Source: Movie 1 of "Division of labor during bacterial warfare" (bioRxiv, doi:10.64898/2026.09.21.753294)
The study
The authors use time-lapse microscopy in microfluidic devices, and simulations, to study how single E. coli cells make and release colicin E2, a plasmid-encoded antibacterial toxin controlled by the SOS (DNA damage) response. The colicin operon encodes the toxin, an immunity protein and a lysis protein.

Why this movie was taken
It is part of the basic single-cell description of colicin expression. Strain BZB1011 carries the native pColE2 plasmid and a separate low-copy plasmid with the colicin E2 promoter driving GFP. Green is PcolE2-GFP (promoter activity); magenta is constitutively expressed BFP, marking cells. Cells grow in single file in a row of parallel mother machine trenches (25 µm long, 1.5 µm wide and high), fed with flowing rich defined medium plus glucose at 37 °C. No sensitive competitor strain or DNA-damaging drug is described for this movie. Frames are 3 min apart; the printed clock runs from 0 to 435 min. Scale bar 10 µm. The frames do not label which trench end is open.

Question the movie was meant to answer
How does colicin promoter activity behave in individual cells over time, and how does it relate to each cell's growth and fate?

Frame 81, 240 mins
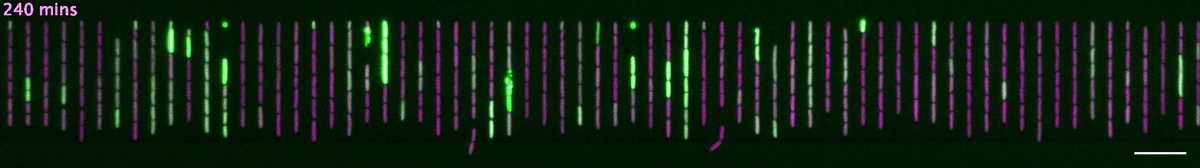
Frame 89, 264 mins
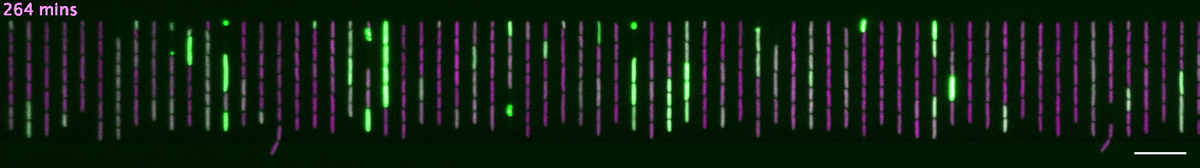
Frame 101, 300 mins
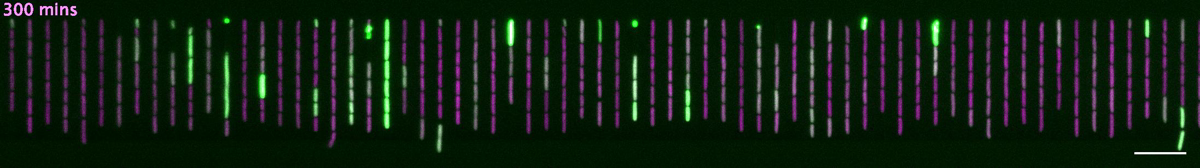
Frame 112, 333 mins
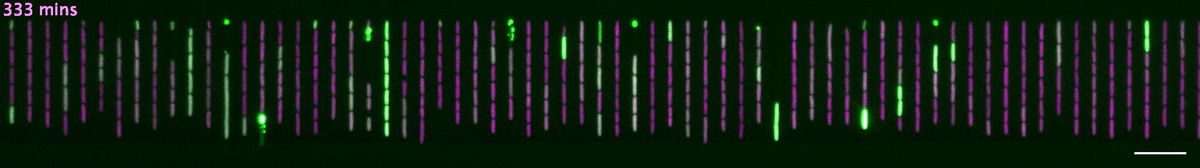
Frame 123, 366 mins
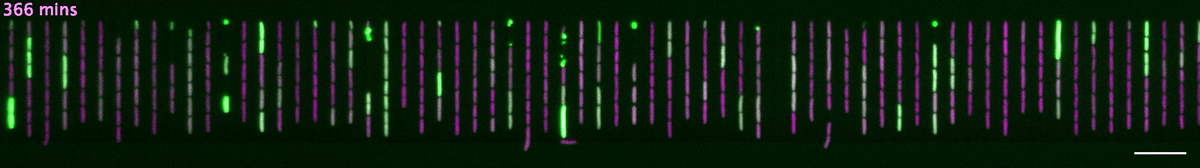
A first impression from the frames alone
Lysis remnants keep strong GFP for hours, so contents are released incompletely. Frames: the trench-21 cell collapses by about 231 min into a lumpy remnant that stays GFP-bright for about 200 min, then loses one lobe between 408 and 420. Compact bright remnants in other trenches also last for hours. BFP looks weak in most of this remnant compared with GFP. Known: small soluble protein should leave an open envelope within seconds. Inference: part of the cytoplasm is resealed in membrane compartments or aggregated, so some colicin may also stay trapped or be released late when lobes burst. This would make the released dose smaller and more spread in time than a lysis count suggests.

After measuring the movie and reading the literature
Burst colicin cells keep some contents for hours
In 8 of 11 colicin-making E. coli cells followed after bursting near the closed end of their trench, about a tenth (6 to 17 percent) of the fluorescent reporter was still held in compact blobs half an hour later, and some blobs lasted hours; whether the toxin itself is held back was not measured.

Some colicin-producing E. coli die to release their toxin, and the source paper treats each death as a rapid burst. The first reader noticed that burst cells leave bright GFP blobs. They do, but what the blobs are, and whether they hold colicin, cannot be tested here: there is no membrane dye, mobility test, unclipped signal or labelled toxin.

In trench 21 the bright cell collapses between frames 77 and 78. Its green signal halves in about 15 min, then stays nearly level until frame 138; by 141 the upper lobe is gone and the lower remains. Among 11 measurable closed-end lyses, 8 kept a clear remnant after 30 min and 3 had emptied almost fully. Five remnants were followed for 115 to 355 min to the movie's end; two others faded late. Some remnants elsewhere in the trench travel outward with neighbouring cells, so they are not fixed to the wall.

The amount is smaller than it looks. Cells are clipped before lysis, so the displayed 15 to 31% is an upper bound. The unclipped halo gives 6 to 17% in the eight, and the blue channel 7 to 17%. The halo is noisy: it gives 13% in trench 44, which looks empty, and falls with time in trenches 21 and 36.

Other movies agree only in part. In Movie 2 blobs remain visible in 4 of 4 lyses, but one keeps about 20% at 150 min while two fall below 1%. In Movie 4 the one lysis followed leaves a small blob for about 15 min. Closed trenches may therefore prolong remnant life.

Weak BFP does not show selective retention, because hidden excess GFP before lysis could explain it. I favour sealed pockets over condensed protein, about 50 to 33, since the lobes are round and one was lost while its neighbour stayed; but that was seen in one cell and could be detachment. Colicin leaves with its immunity protein and may behave differently from GFP. A smaller, more spread dose is possible for a minority share, and would not alter the paper's main argument.

The paper itself draws and images such dots in Fig. 1C and shows them in Fig. 2I, without measuring or discussing them in the passages found; Fig. S2 adds nothing on this. Earlier work with this reporter describes GFP efflux at self-lysis (PMC7372221). What is added is a leftover fraction, its duration and its variation between cells. The deciding test is photobleaching recovery with a membrane dye and labelled colicin at unsaturated exposure.

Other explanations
1. Aggregated or condensed protein (about 33%). For: compact, bright, stable, low blue. Against: no foci beforehand; a whole lobe lost abruptly in T21.
2. Wall adsorption or autofluorescence (about 5%). Against: appears only at collapse with full green brightness; remnants in T29 (first event), T39, T48 and T54 move outward with the cell file.
3. Display clipping. It inflates the size (15 to 31% becomes roughly 6 to 17%) but does not create the remnant.
4. Poor washing of the dead end (contributes to lifetime, about 10% as sole cause). Against: T7, T10 and T44 cleared in the same geometry. For: in the open chamber of Movie 4 the one remnant followed was gone from view after about 15 min.
5. Surviving cell: no growth for hours.
Lobe loss in T21: bursting and detachment cannot be separated at 3 min per frame.

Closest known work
Nearest opened: PMC7372221, same strain background and PcolE2-gfp reporter: self-lysis is GFP efflux with PI influx by 'leakage of the cytoplasm'. Same: GFP leaves at lysis. Left as new: a measured leftover and its duration; its Fig. 2C and videos were not viewed and may show a residue.
PMC4353708 (opened): ColE2 lysis gene sets amount released; no retained residue in passages read.
PMC5292716 (opened): single-cell colicin expression; E2 lysis rare.
PMC10865782 (opened): lambda lysis leaves rod-shaped ghosts, often with blebs; different lysis system.
PMC4834629 (abstract only): explosive lysis makes membrane vesicles in P. aeruginosa.
Pugsley & Schwartz 1984 on colicin E2 leakage (cited in PMC7372221) was not available; incomplete release may be described there.

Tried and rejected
BFP/GFP ratio as a vesicle-against-aggregate test: green is clipped before lysis and blue rises with green in live cells, so proportional loss could give the same ratio. mKate2 in Movie 2: red and yellow share a channel and saturate. Green-only classifier as a remnant detector: T22 live cells give false positives. My first halo estimate (4 to 23%, hand-set baseline) is replaced by a check. My earlier wording that remnants 'barely fade for hours' was too wide: it holds for display signal in T13, T21, T36 and T53, not for T7, T10, T44, T32, T60 or Movie 2 A and C. Signal of the empty envelope: only 0.5 to 2.4 grey levels above background, not usable. Frame-registration offsets in a check alias with trench spacing and were ignored. PMC1847374 could not be read.

